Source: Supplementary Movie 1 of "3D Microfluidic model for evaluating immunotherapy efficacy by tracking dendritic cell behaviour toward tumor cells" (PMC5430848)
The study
The authors build a microfluidic chip joining an immune compartment to 3D tumor compartments, and use it to follow human dendritic cells made from blood monocytes with interferon-alpha and GM-CSF (IFN-DCs) in the presence of SW620 colorectal cancer cells, either untreated (NT) or pre-treated with romidepsin plus interferon-alpha (RI).

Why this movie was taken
It shows the NT side of the chip; a companion movie shows the RI side. In the competition set-up, NT and RI cells sit in opposite tumor-chambers of one device. Left, labelled 3D-NT SW620: tumor-chamber with untreated SW620 cells in type I collagen. Middle: narrow horizontal connecting-channels (200 µm long, 12 µm wide, 10 µm high). Right: immune-chamber loaded with floating IFN-DCs. Transmitted light, no fluorescent staining; 4x objective in an incubator. Images were recorded every 2 min, though the file may not keep every one. The printed clock runs from 0 to 72 h; no scale bar.

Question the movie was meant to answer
How do IFN-DCs behave over 72 h when the neighbouring tumor-chamber holds untreated cancer cells?

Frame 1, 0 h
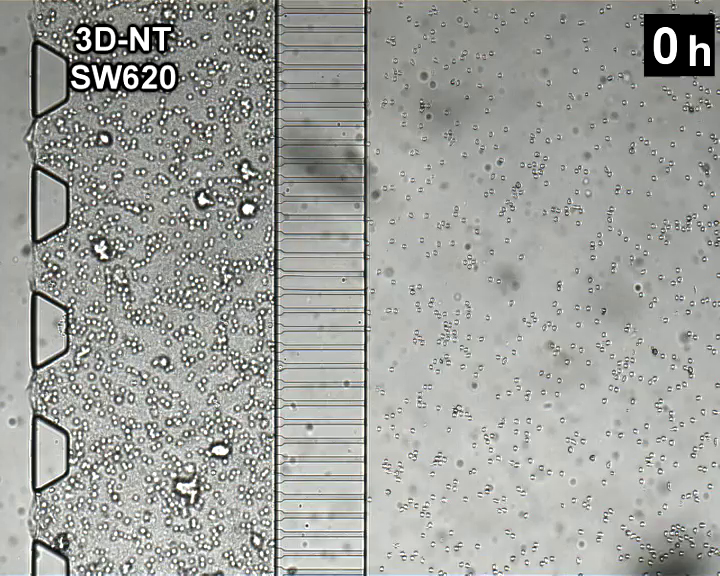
Two human cell populations share this chip, and the test is whether one goes to the other. SW620 colorectal cancer cells, untreated here, sit in collagen I. IFN-DCs, antigen-sampling cells that normally crawl in an amoeboid way and steer by chemokines and danger signals from stressed or dying cells, float in the immune-chamber. Soluble factors can diffuse between the two through the connecting-channels, but at 12 by 10 µm these are about as wide as a dendritic cell, so a cell crossing them probably has to deform and move actively. Romidepsin plus interferon is intended to make tumor cells more attractive and visible to dendritic cells. This side therefore shows how far IFN-DCs roam, and whether they invade, when the cancer cells have not been treated.

At 0 h neither population shows sign of a response. The SW620 cells are round and spread through the gel as singles and small groups, with a few larger bright clumps, probably aggregates carried over from loading. No elongated cells are evident, as expected soon after embedding. The IFN-DCs are also round and scattered unevenly, without massing at the channel mouths. The channels hold only a few specks and no clear migrating cells, so this is essentially a pre-migration baseline; motility itself cannot be judged from one frame.

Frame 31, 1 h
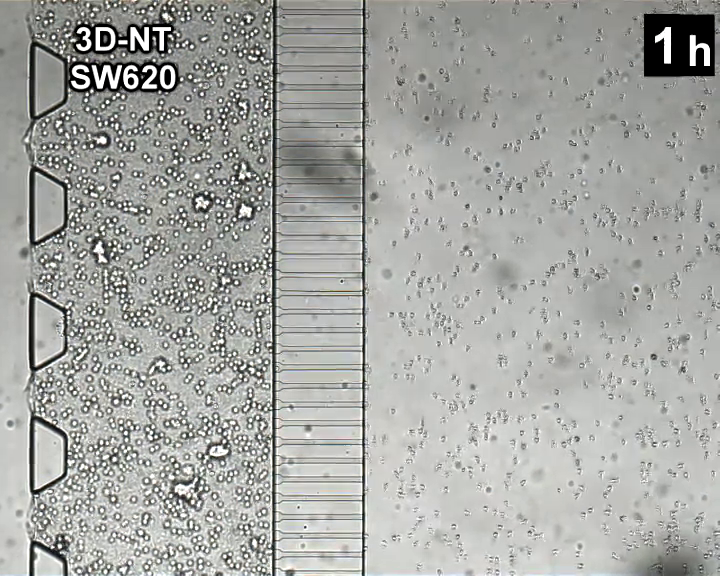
The IFN-DCs are being redistributed within their own chamber but are not yet heading for the tumor. Their scattered pattern changes most early in the hour, with neighbouring cells shifting together and mainly along the chamber rather than toward the channels; later the groups hold their arrangement better. That timing points to passive drift of freshly loaded, weakly attached cells in residual flow as pressures even out and cells settle, although some crawling could be hidden within it. The stacked, streaky outlines of many IFN-DCs are probably video blending of moving cells, so they are not evidence of polarisation.

The SW620 cells stay round and keep their places, as expected for cells held in collagen. No IFN-DC clearly enters a channel and none mass at the mouths. One hour is probably too short to establish a steady gradient of tumor-derived factors across the chamber, so this says little yet about attraction.

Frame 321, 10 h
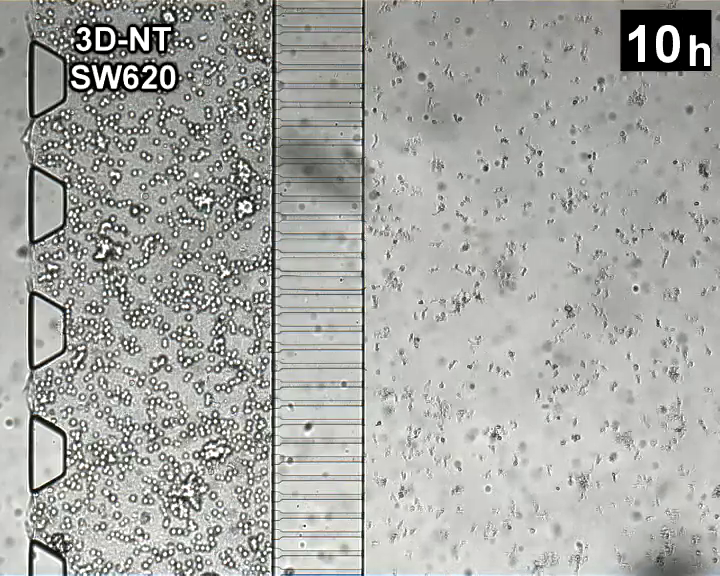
The IFN-DCs go from drifting single cells to active cells, and some of them already cross to the tumor. From about 2–3 h, single squeezed cells enter channels from the immune side and run the 200 µm toward the gel, mostly in about 30–90 min, or roughly 2–7 µm/min. At least fifteen traverse by 10 h, and nearly twice as many if fainter tracks count. They move at different times in different channels, and some pause or turn back, which suits active crawling better than flow alone, though a weak bias from flow is possible. Once in the gel they cannot be followed.

Most IFN-DCs stay behind, becoming irregular from 4–5 h and joining short chains and clumps by 7–10 h. In other monocyte-derived dendritic cells, such clustering depends on CD18 integrins [PMC6783514], a plausible basis here. From about 6 h they also gather along the channel-side wall, where the strip within about 45 µm goes from sparser than the deep chamber to about 1.6 times as occupied.

The SW620 cells remain mostly round and in place. Between about 7 and 10 h, the bright compact clumps lose their glare and individual cells become visible in them, probably as aggregates loosen, although gel pockets refilling or a focus change could look similar.

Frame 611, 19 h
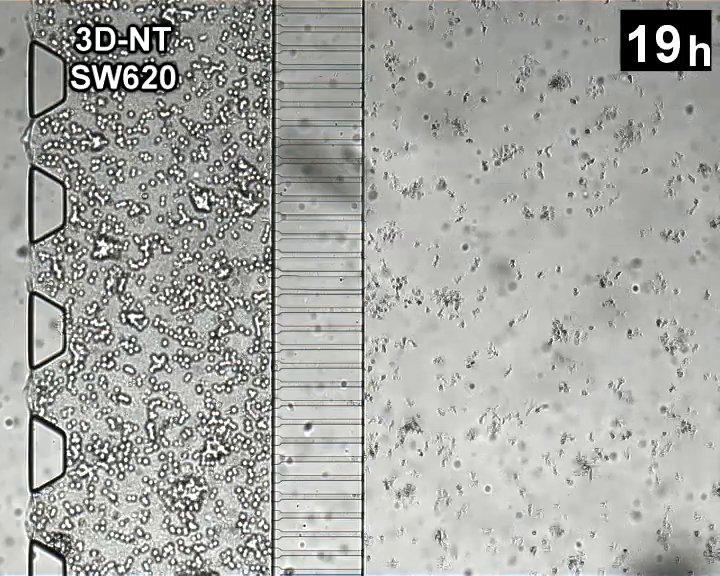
The IFN-DCs keep sending single cells across to the tumor while the rest remodel their clusters. At least five traverse a channel between 10 and 19 h, and about a dozen if fainter tracks count, each within about an hour and toward the gel, so crossing continues but is less frequent than before 10 h. Others press into the channel-side wall: by about 15–19 h the strip beside it is roughly twice as densely occupied as the deep chamber. This could reflect attraction by soluble factors, or crawling cells that are retained where they meet an edge.

Deeper in, short chains gather into fewer, denser clumps by about 13–14 h, leaving wider bare areas. Some clumps then stay in roughly the same place to 19 h while nearby small groups come and go, as expected for crawling cells that repeatedly join and leave adhesive contacts.

The SW620 cells stay largely in place, but more form irregular pairs and small groups, probably through cell–cell adhesion, limited spreading and perhaps division, which cannot be resolved here. Several larger aggregates now look tighter, with continuous edges; this weakens my earlier reading that they were loosening, which was probably a transient or optical change.

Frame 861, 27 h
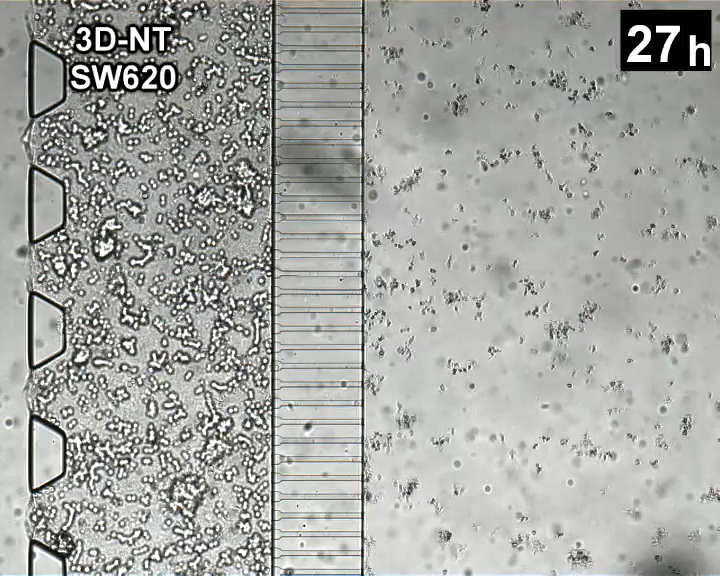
The SW620 cells are joining into a multicellular pattern while IFN-DCs still cross in small numbers. Many of the single tumor cells and pairs of 19 h have become short, branching cords and irregular groups, with more bare collagen between them. Cell–cell adhesion and pulling on the matrix are probably involved; division is also plausible, since colorectal lines commonly double in about a day, but no mitosis can be resolved. Some large aggregates stay compact, but one near the channels holds until about 25 h and has largely lost its tight outline by 27 h, so the tightening I noted earlier was not a general or lasting trend.

At least three IFN-DCs traverse a channel toward the gel, and about ten if fainter tracks count. From 20 to 24 h, a motile cell enters another channel from the tumor side, probes about 70 µm and goes back, probably an IFN-DC that had already crossed.

Most IFN-DC clumps persist in roughly the same areas while their members rearrange more slowly. From about 24 h their cells look darker and more distinct, possibly because they move less between frames, though blending or focus could contribute. The channel-side wall stays about twice as densely lined as the deep chamber.

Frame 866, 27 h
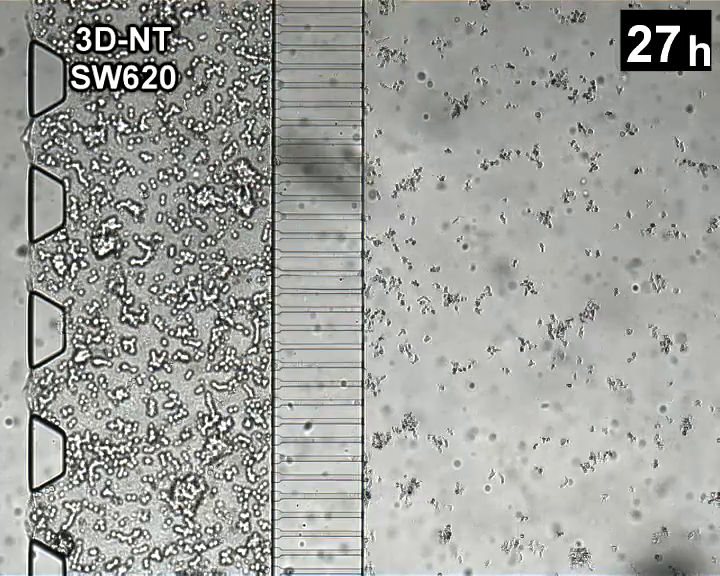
Within less than an hour, the IFN-DCs exchange and reposition cells around clumps that stay put, while the SW620 cords barely change. The immune cells are therefore the faster population on this timescale; the tumor rearrangement I described up to 27 h accumulates over many hours. Beside the channel-side wall, a loose IFN-DC group becomes a denser clump, and a few cells now lie between it and a neighbouring clump that has hardly moved. Farther into the chamber, a small chain appears next to a large persistent clump, while another chain keeps its place. Such mixed changes fit local crawling with reversible adhesion better than flow, which would shift neighbours together.

Several IFN-DCs look elongated or irregular with less frame blending, so some of the shape is probably real polarisation, but it has no common orientation. No cell is clearly seen crossing in this short interval. The tightening group adds to the cells already lining the wall, and could reflect local adhesion, trapping at the edge or attraction to the tumor side; this interval cannot separate them.

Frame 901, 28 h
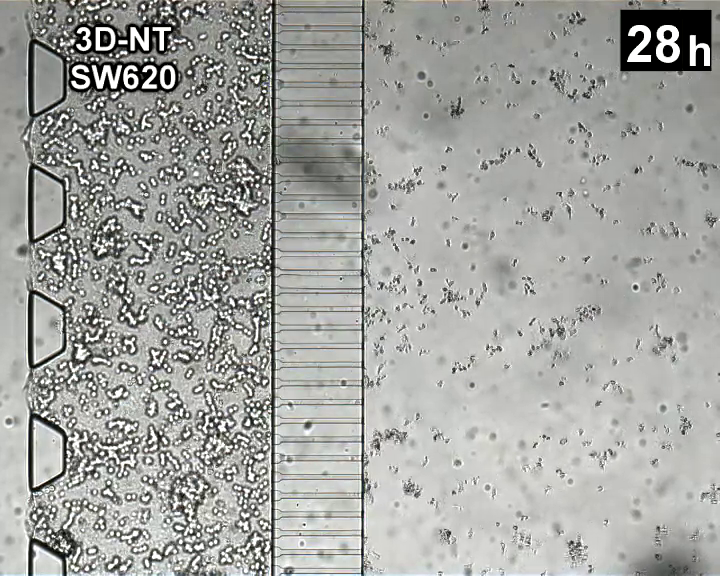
Neighbouring IFN-DC clumps are now merging while others loosen, so their adhesions can be remade within about an hour. Beside the channel-side wall, the dense clump and the neighbour I described as separated by a few cells become one elongated group. The cells between them first form an uneven bridge, then the outer clump loses its separate shape as its cells come to lie along the bridge. Crawling cells that touch both clumps and pull on their contacts would explain this, although individual cells cannot be followed.

The same happens farther in, where two clumps become linked in an arc, so fusion needs no cue from the channels. Meanwhile a chain deep in the chamber breaks into scattered small groups, and a large clump persists with a looser outline. These opposite outcomes argue against bulk flow, and no IFN-DC visibly crosses.

The SW620 cords hold their arrangement; slightly softer aggregate edges could be focus.

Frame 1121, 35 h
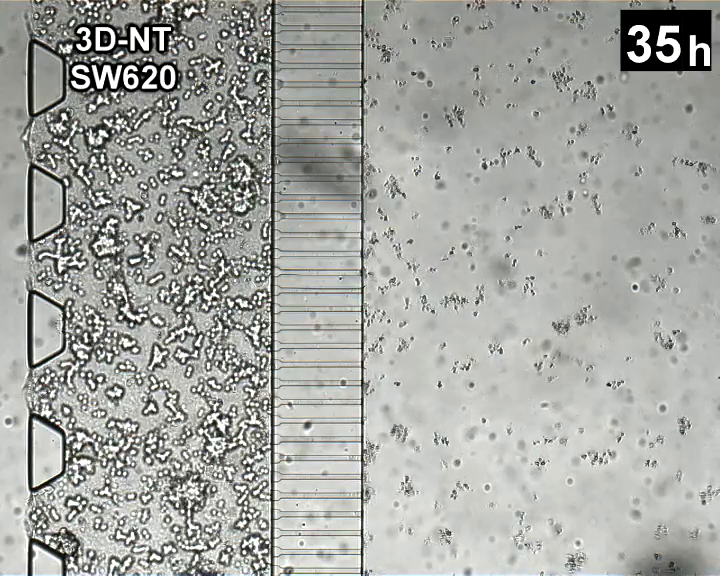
The SW620 cells continue building their multicellular pattern, pulling into thicker, brighter, smoother-edged groups with clearer collagen between them. Beside the post-side border, a loose cluster becomes a branched, star-like group by about 33 h and keeps its arms to 35 h; nearer the channels, scattered small groups draw into a ragged aggregate from about 32 h. Cell–cell adhesion and contraction probably drive this, perhaps with proliferation, but no division can be resolved. An aggregate close to the channels becomes rounder again, so the loss of outline I noted by 27 h was not permanent disassembly.

A few IFN-DCs still cross. One waits in a channel mouth for several hours, then squeezes through as an elongated cell by about 33 h; another traverses at about 32 h and a third enters near 29.5 h. Waiting before a run fits a cell that must deform to pass, rather than one carried by flow. More channel mouths now hold a lingering cell.

In the chamber, the elongated group beside the channel-side wall shortens into a compact clump by about 30 h, and the arc deeper in resolves into two adjacent clumps. Turnover is falling: most other chains keep their places from one hour to the next.

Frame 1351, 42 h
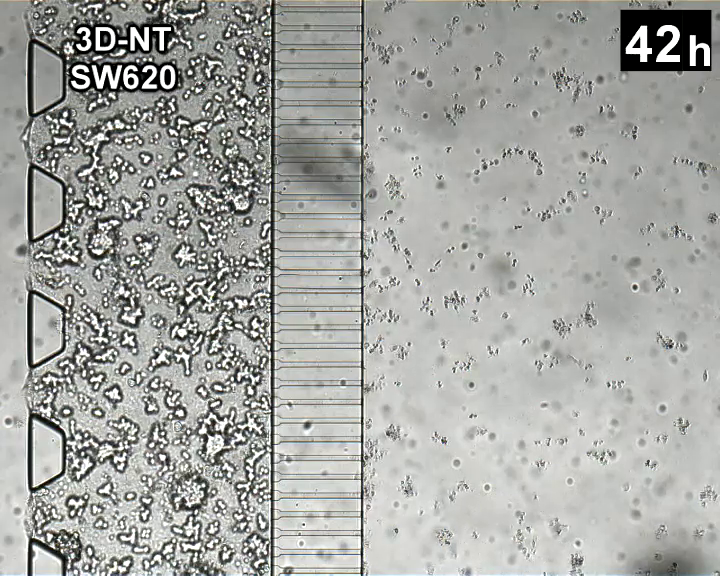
The SW620 cells are consolidating their branching pattern into thicker multicellular islands, while the IFN-DCs are settling into longer-lived contacts. Beside one post, loose tumor cells draw together into a wedge-shaped group by about 39 h and stay joined. Nearer the channels, the ragged aggregate fills into a bright, continuous mass mainly by 37–39 h, and a neighbouring one gains a rounder outline. Collagen clears around these groups, so inward gathering through cell–cell adhesion and contraction is probably contributing. Division could add bulk but cannot be resolved. The star-like group persists with blunter arms, so branching looks like a stage that can compact.

Most large IFN-DC clumps and chains keep their places for these 7 h, and one broken chain becomes a more continuous arc by about 40 h. Turnover has slowed further, probably through firmer adhesion or falling motility; lower viability is also possible. Crossing has become rare: one IFN-DC that had sat in a channel mouth since about 32 h pushes in at about 37 h and reaches the gel by 39 h. Several others sit just inside mouths without going through, and the channel-side wall remains more than twice as densely lined as the deep chamber.

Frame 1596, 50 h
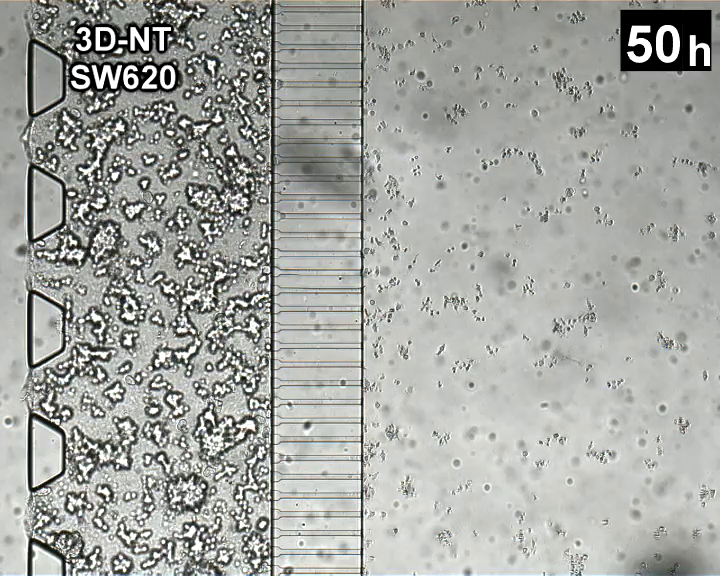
The SW620 cells now link neighbouring islands into larger ones, while the IFN-DCs make only small changes around long-lived clumps. Beside one post, two loosely touching tumor groups become a continuous, branching island by about 46–48 h and stay joined to 50 h. Nearer the channels, the bright aggregate gains an arm of cells reaching toward the channel-side border by about 48 h, and a branched group closer to the middle of the gel redirects its arms sideways. A round aggregate nearby stays intact throughout. Cell–cell adhesion and traction on collagen probably drive this slow joining; proliferation may add bulk, but no division can be resolved.

Most IFN-DC clumps hold their places. However, two deep in the chamber become bridged, while a nearby chain thins into separate clumps and a line near the channel-side wall scatters. This continued exchange argues against wholesale loss of viability, the alternative I raised at 42 h, although some cells could be dying. No IFN-DC clearly completes a crossing, but cells keep shuffling just inside a few mouths, and the strip along the wall fills from about 2.3 to 2.8 times the density of the deep chamber. Cells near the wall also change places more than those deep in it.

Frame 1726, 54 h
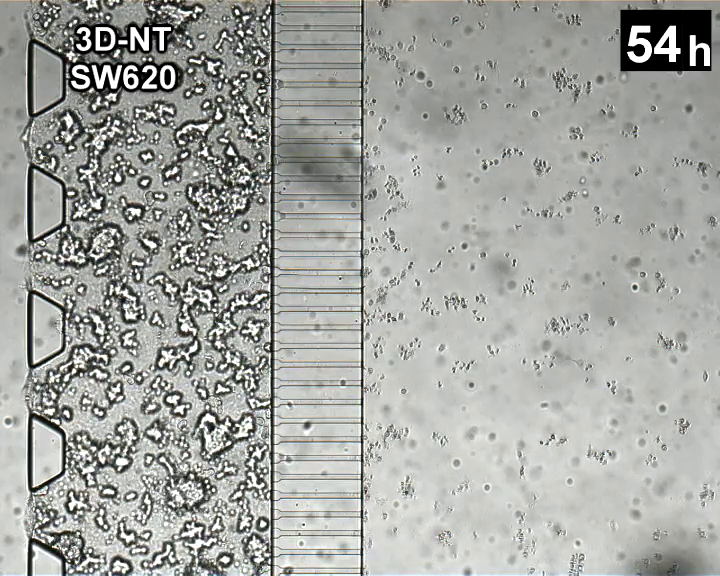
The SW620 cells are condensing some islands while others loosen, so their assembly is still reversible. In the middle of the gel, a branched group extends a curved arm by about 51-52 h and ends up as a hooked cord joined, or nearly joined, to the group beside it. Nearer the channels, the large aggregate that gained an arm fills in and takes on a smoother outline, mainly by 52-53 h. Adhesion and contraction probably pull these cells together. In contrast, the branching island beside one post breaks into grainier subgroups, so the lasting union I described at 50 h was only partial. The round aggregate also looks more granular, perhaps through cell rounding or death, though focus could contribute.

One IFN-DC crosses just after 50 h: it enters from the crowded wall, squeezes through as an elongated cell and reaches the gel side in about 40 min, so some IFN-DCs are still capable of the passage. The others keep exchanging contacts: the long arc deep in the chamber resolves into a compact clump and a short chain, and a bridged clump loses its side arm. Small groups rearrange along the channel-side wall, which stays densely lined without further crossing.

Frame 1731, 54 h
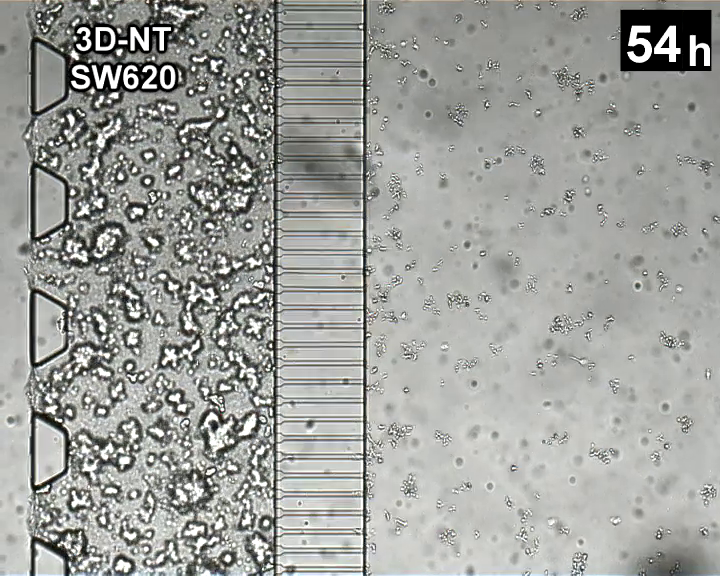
The SW620 cells keep their multicellular architecture over this short interval. Most of the apparent change comes from a small stage shift and refocus, which brightens the tumor islands and sharpens the IFN-DCs. The hooked cord still reaches, or nearly reaches, its neighbour, so that arrangement is not just a focus effect. The branching island beside one post looks more continuous again, so the grainy break-up I described at 54 h was probably at least partly optical.

A few crisp-edged cells now stand out among the tumor islands, some near the channels. Faint outlines were already at several of these positions, in places since about 30–40 h, so they probably lie in another plane, perhaps on the chamber floor. They did not arrive just now. They could be spread SW620 cells, or some of the IFN-DCs that crossed earlier and settled; nothing here tells these apart.

The large IFN-DC clumps persist, with slight repositioning in smaller groups. The clearer view resolves individual bright cells, and one slender, stretched cell or group deep in the chamber suggests extended processes. The wall-side cells stay densely packed, and none visibly crosses in this interval.

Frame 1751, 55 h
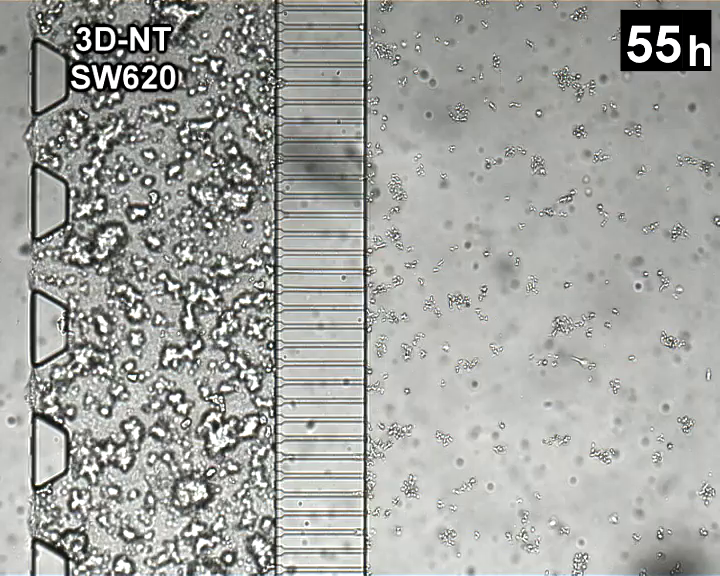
The SW620 cells largely keep their architecture over this interval, while the IFN-DCs continue exchanging contacts around clumps that stay put. The hooked tumor cord and its neighbour still touch or nearly touch. The round aggregate gradually looks tighter and brighter, but many other islands look grainier as focus drifts, so compaction is only a possibility. The crisp-edged cells among the islands hold their positions throughout, so they are not moving detectably through the gel, and their identity remains open.

Deep in the immune-chamber, a small IFN-DC clump draws out into a slanting chain while the large clumps beyond it persist. Near the channel-side wall, one clump loosens and others fill in slightly. Crawling cells with reversible adhesions would explain such opposite changes. The slender cell or group deep in the chamber keeps its stretched shape and place, which suggests it is anchored, not migrating. No IFN-DC is seen passing along a channel; cells already sitting in two mouths only shift within them. The wall is still densely lined, so gathering there continues to outlast passage.

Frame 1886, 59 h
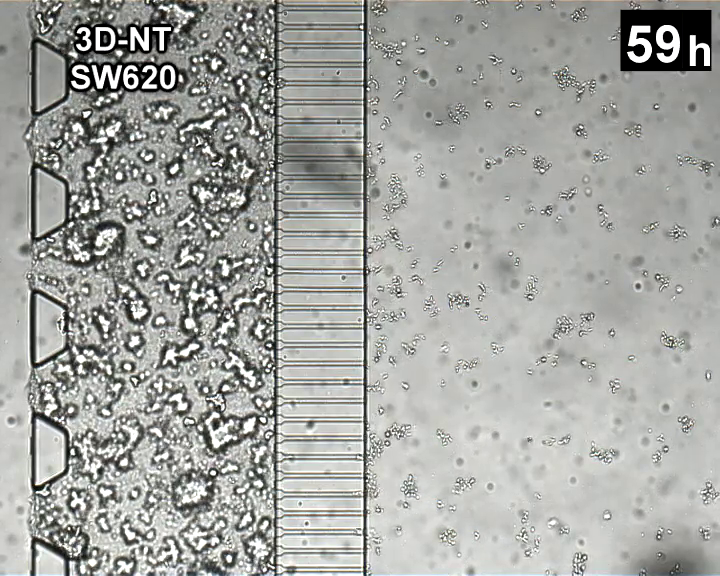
The SW620 cells are pulling some neighbours into smoother cords while letting other links go, so the tissue-like pattern is still being remodelled. Near the channels, the large aggregate and the cells beside it join into one angular island by about 57 h and stay joined, and scattered groups line up into a slanting cord. In contrast, the hooked cord shortens its curved arm and now sits apart from its neighbour. Contraction along cell-cell contacts could produce both outcomes. Some crisp-edged cells keep their positions but change outline, with one group broadening, so they are probably attached living cells; their identity remains open.

The IFN-DCs also exchange contacts: the slanting chain splits into two clumps, while a thin chain lower in the chamber rounds up. The slender cell or group loses its stretched shape by 59 h, probably through retraction or detachment, so its anchoring was temporary. The strip along the channel-side wall fills further, to about three times the density of the deep chamber. Cells stay in two channel mouths but none visibly crosses, so IFN-DCs still collect at the tumor side of their chamber without going on.

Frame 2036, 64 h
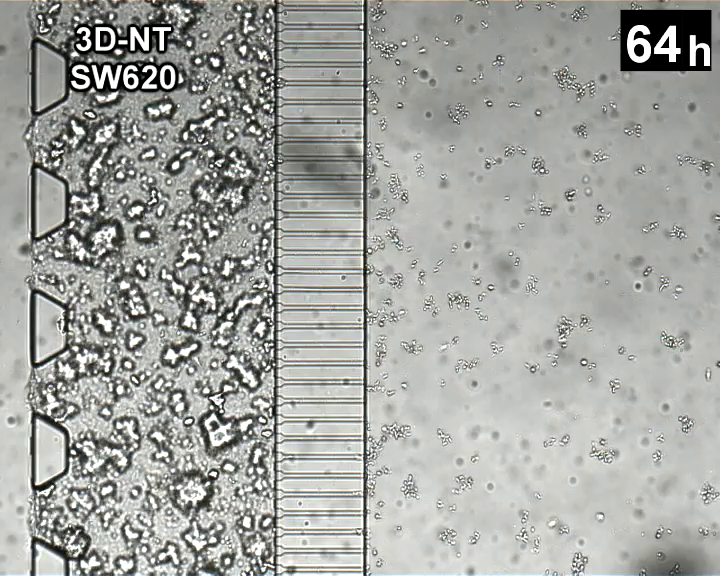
The SW620 cells are still shortening and joining their cords, and islands near the channels are becoming denser as their side links give way. The angular island pulls into a compact block around the small gap it already had, mostly by about 62 h, and its channel-side arm separates; the union I described by 57 h was therefore only partly lasting. Just above, separate groups align into a smooth slanting cord by about 62-63 h and stay joined. Beside one post, a loose group fills into a more continuous island. Contraction along cell-cell contacts and traction on collagen probably drive this; proliferation may add bulk. The round aggregate near another post loses its smooth rim and looks granular, through rearrangement, cell death or focus.

The IFN-DCs make smaller changes: a slanting chain deep in the chamber rounds into a tight clump and a side group beside a large clump shrinks, while most clumps keep their places. Cells along the channel-side wall change places more than those deep in the chamber and remain about three times as dense, so motility persists there. A few sit in channel mouths, but none visibly crosses.

